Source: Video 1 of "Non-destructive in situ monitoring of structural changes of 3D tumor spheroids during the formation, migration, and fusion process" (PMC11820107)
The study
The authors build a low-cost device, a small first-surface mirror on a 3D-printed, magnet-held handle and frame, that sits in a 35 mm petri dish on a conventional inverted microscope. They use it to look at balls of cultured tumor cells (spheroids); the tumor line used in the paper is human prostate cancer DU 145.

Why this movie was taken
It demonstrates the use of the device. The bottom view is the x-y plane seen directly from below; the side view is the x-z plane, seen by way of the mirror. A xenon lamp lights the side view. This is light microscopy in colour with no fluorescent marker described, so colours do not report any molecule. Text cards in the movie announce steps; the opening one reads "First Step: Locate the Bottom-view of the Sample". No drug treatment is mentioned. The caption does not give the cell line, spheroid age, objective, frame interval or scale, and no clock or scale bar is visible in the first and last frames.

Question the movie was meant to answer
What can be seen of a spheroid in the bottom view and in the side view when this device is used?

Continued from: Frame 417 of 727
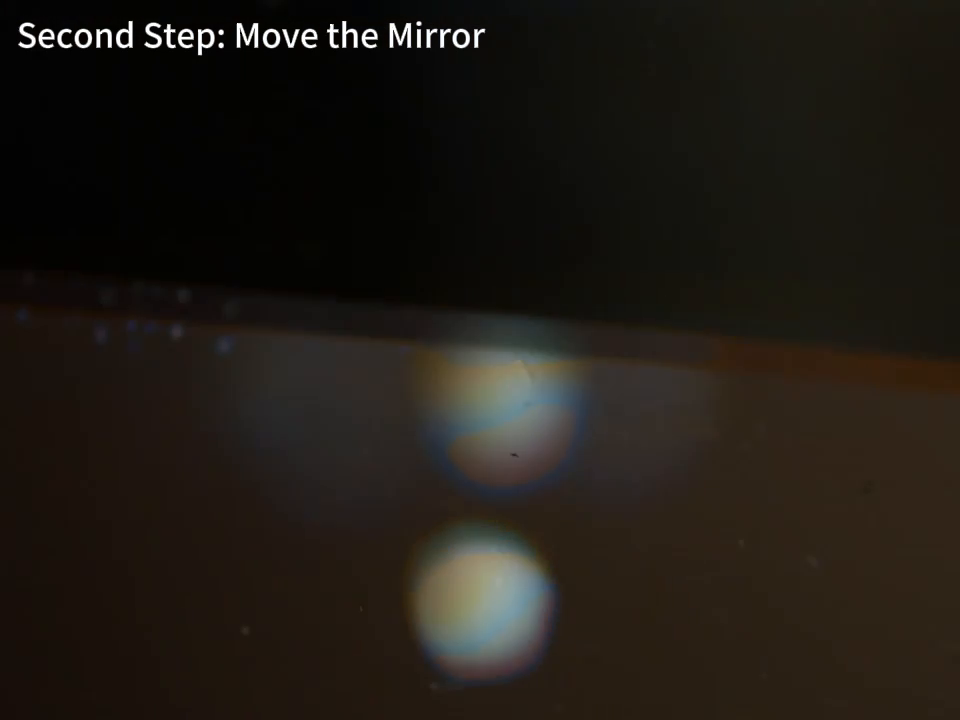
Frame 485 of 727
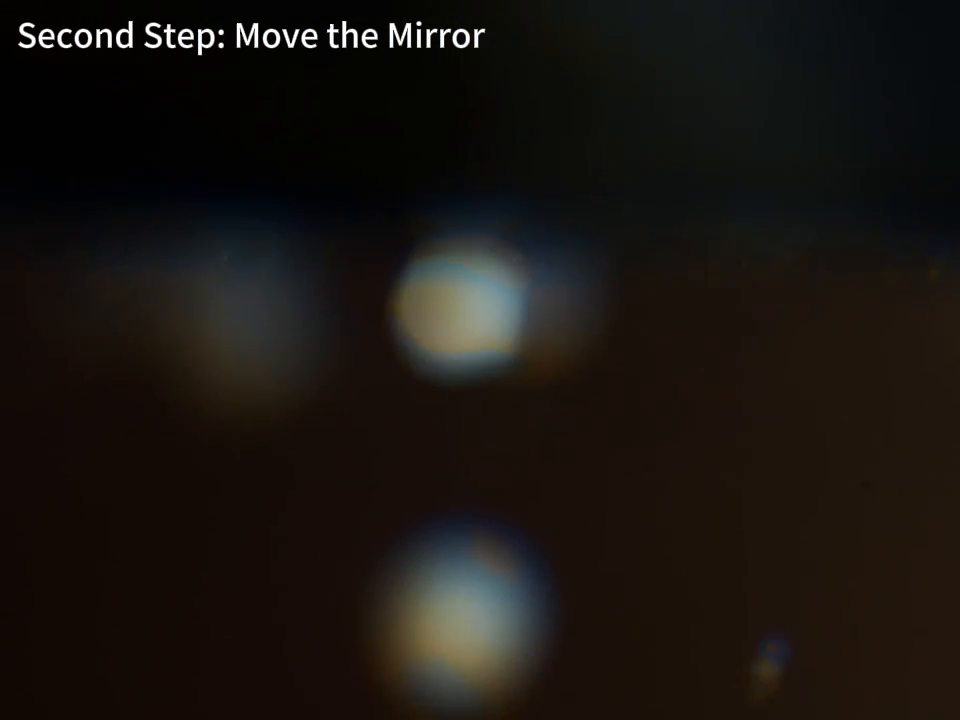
The spheroid shows enough height to look like a ball rather than a spread sheet: its side image comes into focus as a rounded profile nearly as tall as wide, and nearly as wide as the sharp bottom view. That fits cells whose junctions and contraction hold the mass up against gravity and adhesion, with no flattened skirt of migrating cells visible. The direct view blurs while the side view sharpens because the two lie at different depths, so the cells did not spread.

The spheroid also creeps partway back. The mirror is drawn away from it by about four-fifths of a diameter relative to the rod, and the body follows by about a seventh, probably carried by returning medium. It keeps the same corner and bumps with only a few degrees of turn. Rolling half a diameter would have brought other cells to the rim, so it probably slid, which implies a weak basal hold.

One flank looks straight where a hazy neighbour overlaps it. The neighbour, perhaps another spheroid out of focus, may mask the curve, so this is no evidence of fusion. The basal contact zone is still unresolved. The final bands in both views probably come from blended images.

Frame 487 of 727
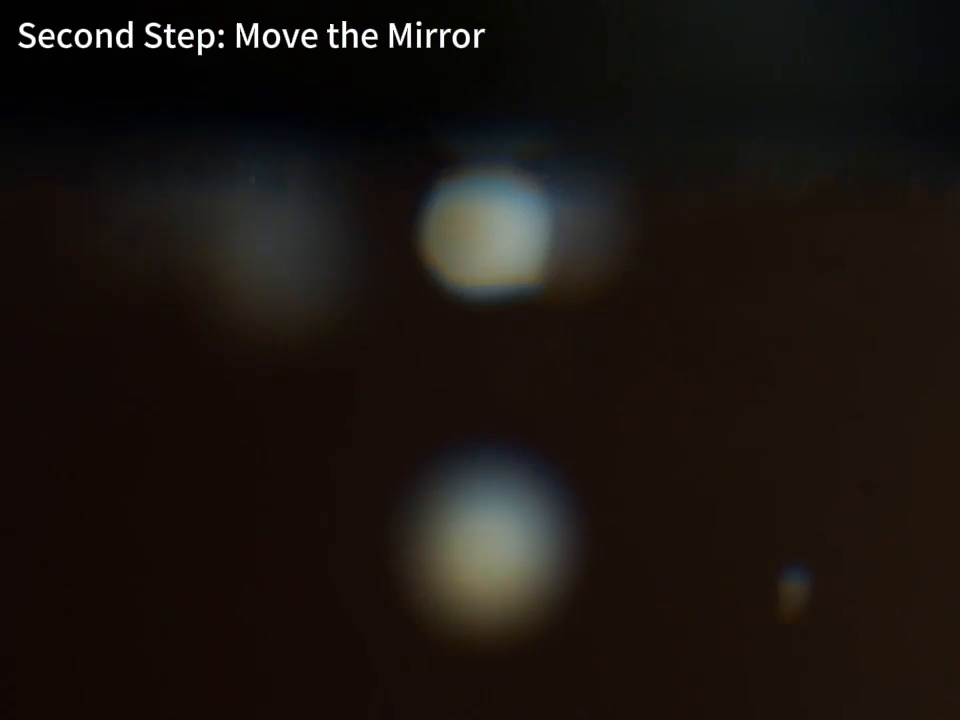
The spheroid shows no cellular response; its bottom view, side image, hazy neighbour and the mirror border have all been carried together, with an isolated speck following almost as far. The gap between the two views is essentially unchanged, so the body did not noticeably roll or slide relative to the mirror. This supports movement of the whole dish. The spheroid slid when the mirror arrived, so its staying put now probably reflects gentler flow and its own weight more than strong basal adhesion.

The bands across both views have mostly gone, leaving coloured fringes at the edges, which confirms that they were blended images rather than layers of cells. The cleaner profile is still about as tall as wide, so the cell mass keeps its ball-like form. One edge facing the bottom view looks flattened, but it is probably not an adherent base: a mirror sending a side view downward should overhang the sample, placing the spheroid's top there and its base beside the mirror border. That contact zone remains too hazy to show whether basal cells have spread.

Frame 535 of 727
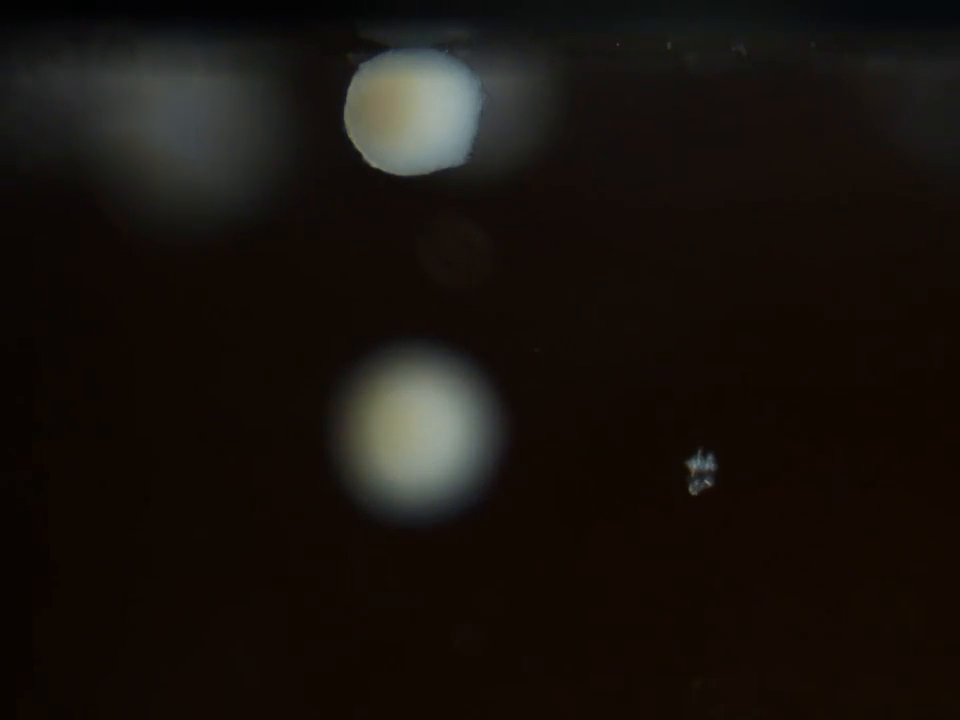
The spheroid's cells stay locked in one compact mass, and the now sharp side profile shows how little it has settled onto the dish. Its flanks curve inward toward the mirror border, where the base should lie, leaving a blunt base perhaps half the full width and no skirt of spreading cells. Together with its earlier sliding, this suggests that cohesion outweighs adhesion, though the contact itself is not clear.

The edge is finely rough, probably from bulging surface cells, but the profile is not a perfect sphere. One flank is straight and ends in a blunt corner, sharp against the hazy neighbour, so I would now call this facet real rather than masking. Uneven packing or an old contact could leave it. The flattened top I described was mostly blur, since that edge now curves.

The isolated speck sharpens with the side image, whose focus should lie above the body, and while the dish is moved it shifts by about a seventh of a diameter relative to the body. It is probably suspended in the medium rather than lying on the floor.

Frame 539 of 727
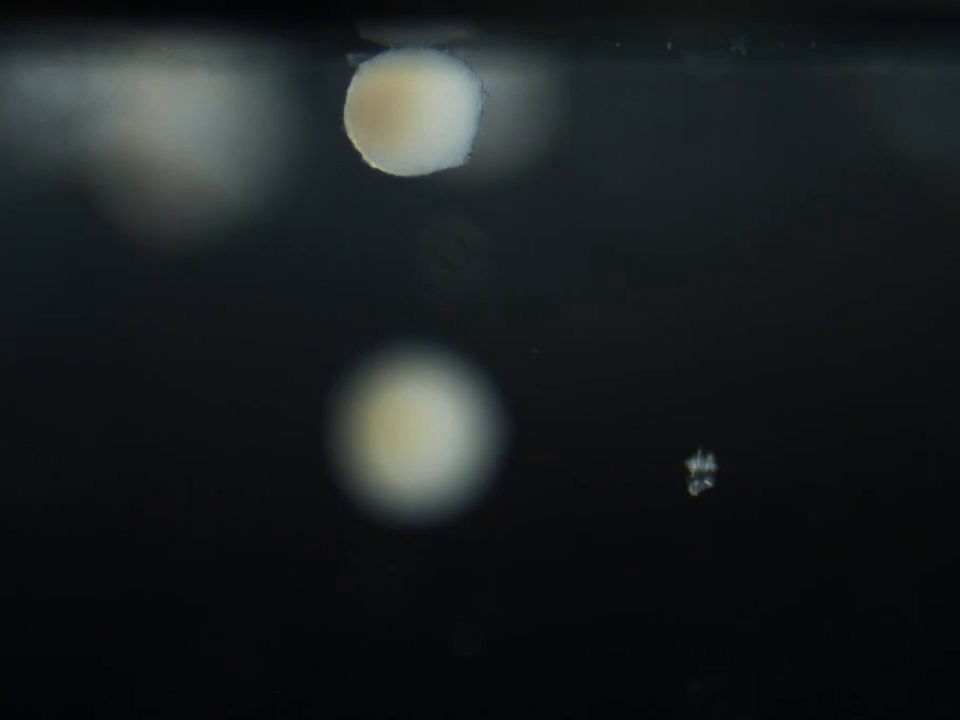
The spheroid's cells do not visibly respond; the lighting changes, probably because the xenon lamp is turned on or adjusted, perhaps with a camera colour correction. Within four frames the hazy neighbours nearly double in brightness and the medium changes hue, while the spheroid brightens by only about a tenth and both its views keep their size and position. Colour correction alone would not brighten the neighbours so selectively. The straight flank and rough edge persist under the new light, which supports a real facet and surface texture.

The warm zone stays on the same side in both views and brightens in step with the paler side, so its contrast does not grow. A starved core would usually be central, but this constancy does not show whether one-sided scattering, pigment or uneven cell density makes the zone; scattering seems likeliest.

The large neighbour now looks rounded, so it may be another spheroid out of focus. A faint shape just beyond the presumed base could be the spheroid's reflection in the dish floor, as seen plainly in another movie of this study. It is not evidence of spreading cells, and the contact stays hidden.

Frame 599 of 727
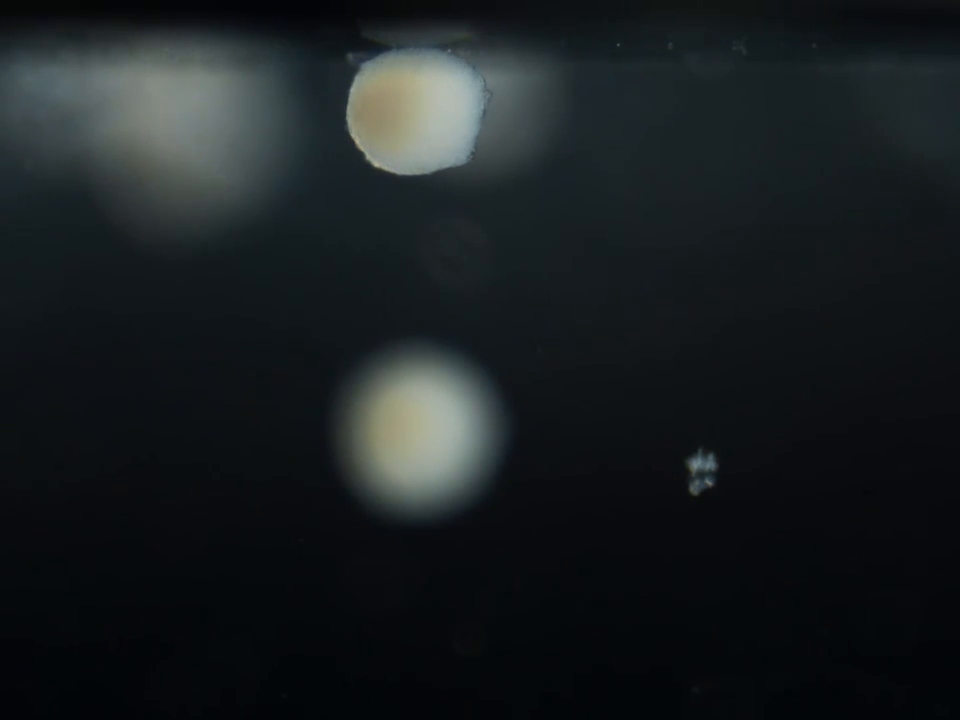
The spheroid's cells hold their arrangement: over this interval the mass does not spread, settle or shed cells, and its side profile stays a little wider than tall, with a height about nine-tenths of its width. The label now names this image the side view of the sample, confirming that it and the blurred disc are two views of one spheroid. A drift of one or two hundredths of its width carries the body and the isolated speck together, so it is not cell crawling.

The straight flank and its blunt corner persist under steady lighting. Its small bumps fit surface cells or loosely held clumps, though no cell borders are resolved. A freshly deformed soft mass could relax toward a sphere, but usually over minutes to hours, so this brief stability cannot show whether the facet is lasting.

The warm zone also stays on one side, giving no sign of a changing core. With the medium still, the body no longer slides, but this does not measure how firmly its basal cells hold.

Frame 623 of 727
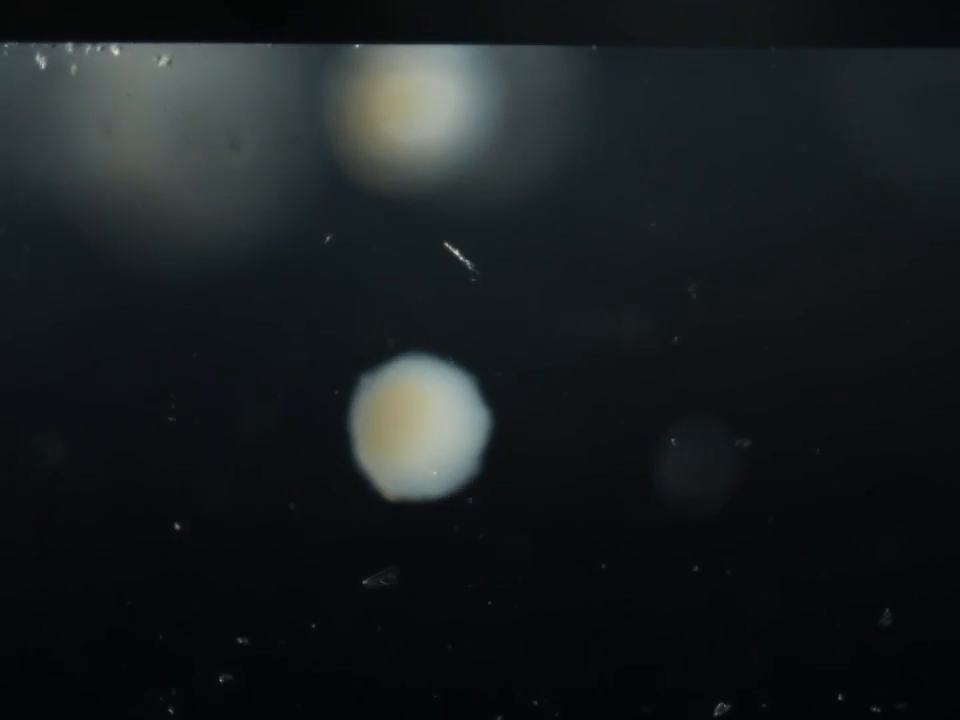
The spheroid's cells still show no rearrangement; the focus moves down through them, first abruptly, then holding, then down again, which places the mass in depth. The bottom-view rim is sharpest just before the rod, the scattered specks and the mirror border come into focus. If that border rests near the dish floor, the widest ring of cells sits above it, as expected of a cohesive ball on a narrow base. With the floor plane sharp, no crawling cells or thin sheet surround the mass, though thin protrusions may scatter too little light to show.

The floor debris now shows that the spheroid has not returned to its old place. It lies about a quarter of a diameter from where it rested before the mirror came, and a bright speck that had lain just outside its edge is now within its outline. A body firmly anchored by basal integrins should not have moved so far, so its hold was probably weak.

The same corner and rim bumps persist, and the sharp bottom outline is about as wide as the side profile was. That profile was slightly shorter than this width, so gravity or packing may flatten the ball a little. The isolated speck that was sharp with the side image now blurs, so it does not lie on the floor.

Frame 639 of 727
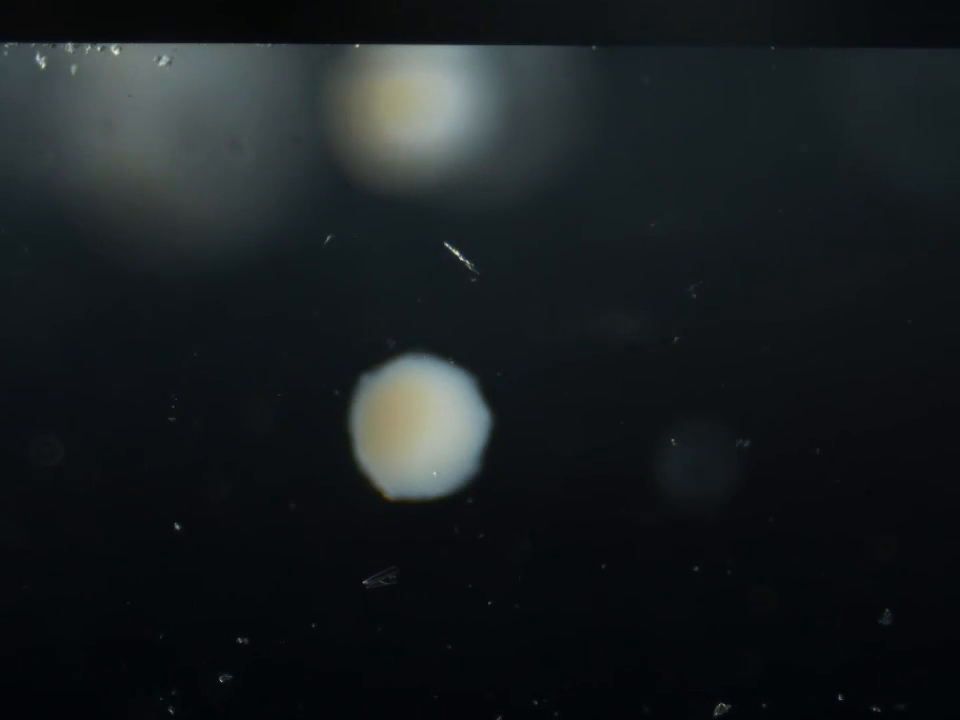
The spheroid's cells do not visibly rearrange; the focus leaves their widest ring abruptly, holds, then abruptly returns. The rim seems to swell and smooth over while the rod and specks blur with it, and all recover together, so this is defocus. Real swelling or contraction of the mass would leave the debris sharp and would be unlikely to reverse so exactly and so fast.

The side image stays blurred throughout, and most so during the hold, which suggests that the focus went below the dish floor and came back. It ends about as diffuse as before, while the rim, rod and specks are all a little crisper, so the focus has settled close to the floor debris, just below the widest ring.

At this level the same blunt corner and surface bumps return at the same width, and still no crawling cells or sheet appear around the mass. Cohesion continues to hold its shape, but the contact zone lies hidden beneath the wider body, so the cells' present grip on the dish cannot be seen.

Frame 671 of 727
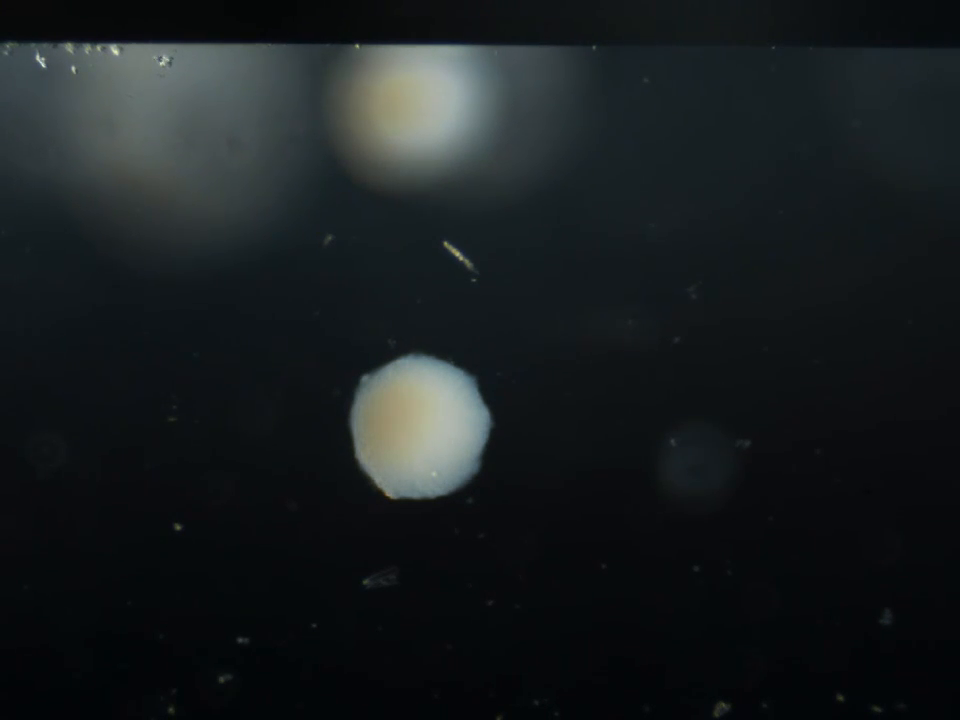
The spheroid's cells hold their arrangement while the focus rises from the dish floor into the mass, mostly midway through the interval, and then settles. The rim sharpens and a fine, pebbly texture appears over the near surface, as expected if individual cells or small groups bulge from a cohesive body, although single cell borders are still not resolved.

The rod and floor specks soften as the rim becomes crisp, again placing the widest ring of cells above the floor. The bright point inside the outline softens too. It keeps the place among the floor debris that it had before the spheroid was pushed, when it lay just outside the rim, so it is a floor speck now beneath the overhanging flank. The basal contact therefore does not extend under that part of the body, which fits a ball on a narrow base.

The width, blunt corner and bumps persist, with no outgrowing cells visible. The contact itself stays hidden, so how many basal cells touch the dish is unknown.

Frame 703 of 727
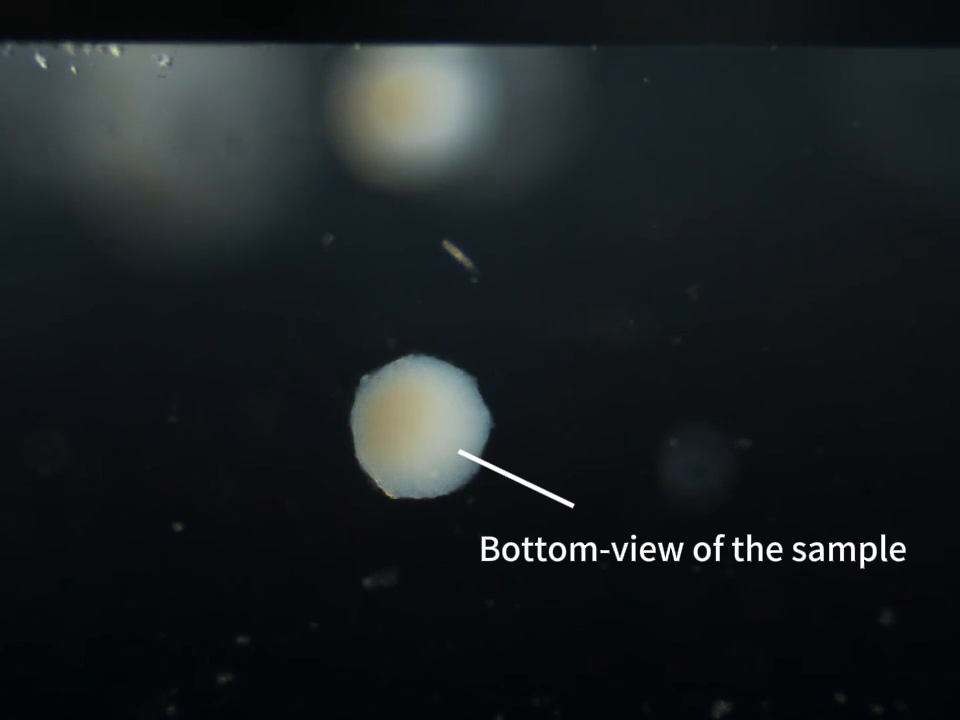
The spheroid's cells show no rearrangement: the mass keeps its width, blunt corner and rim bumps, and no cells crawl out or detach. The label now names this outline the bottom view of the sample, settling that it and the blurred patch by the mirror are two views of one spheroid.

The focus drifts slightly higher, so the rod and floor specks soften while the rim stays crisp. The bright point within the outline nearly fades along with them, supporting debris on the floor beneath an overhanging flank rather than a feature of the cell mass.

Together, the nearly round bottom outline and the slightly shorter side profile seen earlier describe a compact, somewhat faceted ball, probably held by cell–cell cohesion. So brief a view cannot show whether the cells are slowly compacting or beginning to spread, and the hidden contact leaves basal adhesion unresolved.

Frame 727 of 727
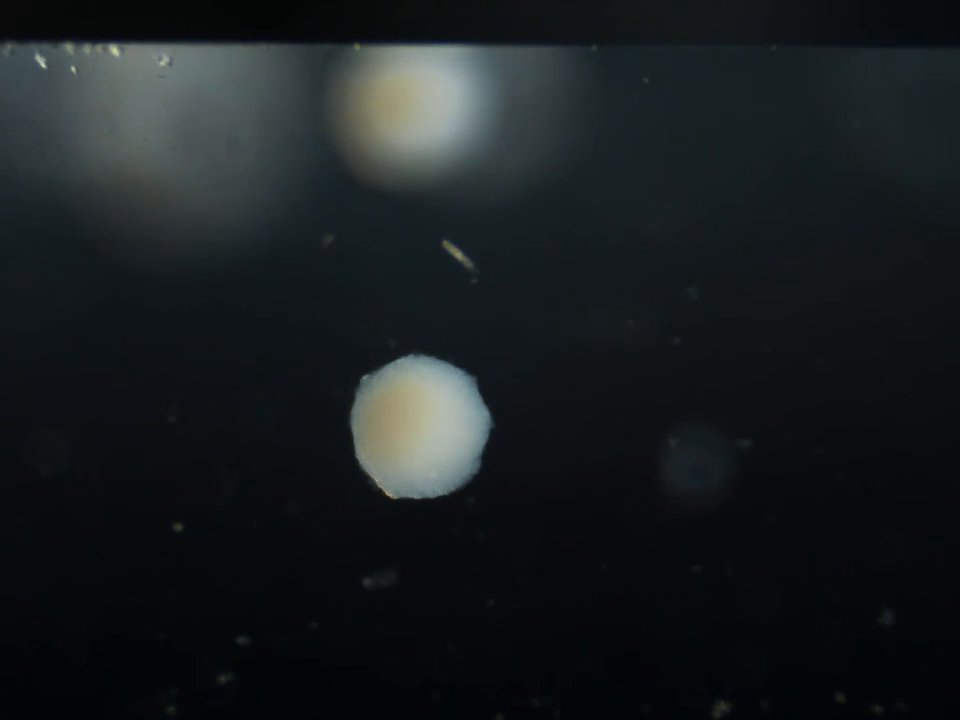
The spheroid's cells do not visibly change in this last interval. The mass keeps its width, blunt corner and pebbly rim, and the short stretch of edge that the label's pointer had crossed now shows the same cohesive border, with no cells crawling out. The rod, floor specks and blurred side image also hold still, so neither the dish nor the focus has moved appreciably.

This stability fits cell–cell junctions and cortical contraction holding a compact ball together, but these cannot be seen without markers. Spheroid compaction, spreading and fusion usually take hours, so the short demonstration records form rather than a cellular response. The one mechanical event was passive: the ball slid over the floor when the mirror came, without changing shape.

Taken together, the two views show a slightly faceted ball, a little shorter than wide, probably narrowing toward its base, which the bottom outline alone could not reveal. Single cell borders and the state of the core remain unknown. Basal adhesion looks weak, but its strength was not measured.

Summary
A tumor spheroid is a mass of cancer cells that, in general, is held together by cadherin junctions and actomyosin contraction, against gravity and adhesion to the dish. These molecules are unmarked here. Until about frame 277, one bright body, later labelled as the sample, was found and focused. Between frames 381 and 417 the mirror arrived, and a second view of the same body appeared beside it. The body then slid over the dish floor, up to about half a diameter away from the mirror. As the mirror was drawn back it came partway back, ending about a quarter of a diameter from where it had rested. Flow of displaced medium is the likely cause, though contact is not excluded. By frames 535–599 the side profile was sharp: a finely rough, faceted mass with inward-curving flanks. The lighting changed near frame 539, without any change in shape. From 623 to 727 the focus went down to the presumed floor and back to the rim, showing a pebbly, nearly round outline. No cells were seen crawling out, detaching, dividing or fusing. Such changes usually take hours, so the movie records form and one passive displacement rather than a cellular response.

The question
The movie answers this partly. The bottom view (frames 671–727) shows a nearly round x-y outline with a blunt corner, small surface bumps and no visible outgrowth. The side view (535–599) adds what that outline cannot give: a height about nine-tenths of the width, one straight flank, and sides that narrow toward the presumed base. Together they indicate a compact, slightly flattened ball rather than a spread disc. In another movie of this study, a seven-day DU 145 spheroid starts as a similar skirtless ball (height about 0.8 of width) and shows a skirt of spread cells in the part labelled 0–6 h. The two views here were not sharp at the same time: the bottom view is blurred at 599 and the side view at 727. Neither view resolves single cell borders, the interior or the actual contact with the dish, and absolute size is unknown without a scale.

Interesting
1. The spheroid has a straight flank and a blunt corner that persist through changes of lighting. They could reflect uneven packing, incomplete rounding or an old contact with a neighbour. I am fairly sure the facet is real, but unsure of its cause. Follow it for hours with and without a myosin inhibitor such as blebbistatin; contraction-driven rounding should slow under the drug.

2. A tinted zone lies off centre, on the same side in both views. It is probably one-sided lighting and scattering, but its contrast barely changed when the light did, and the spheroid never turned by more than a few degrees, so denser or dying cells are not excluded. Rotate the dish under fixed light: a cellular zone should turn with the spheroid. Then test with viability and hypoxia dyes.

3. The spheroid slid when the mirror arrived and kept its shape and orientation, and its flanks narrow toward a base without a visible skirt of cells. A floor speck that had been outside its rim ended beneath it. I am fairly sure of the movement and moderately sure that it means cohesion outweighs adhesion. Apply gentle flow of known speed at increasing times after plating, image paxillin at the contact, and compare fibronectin-coated with non-adhesive dishes. For anyone using the device, the mirror should be brought in slowly, since it can move an unattached sample.

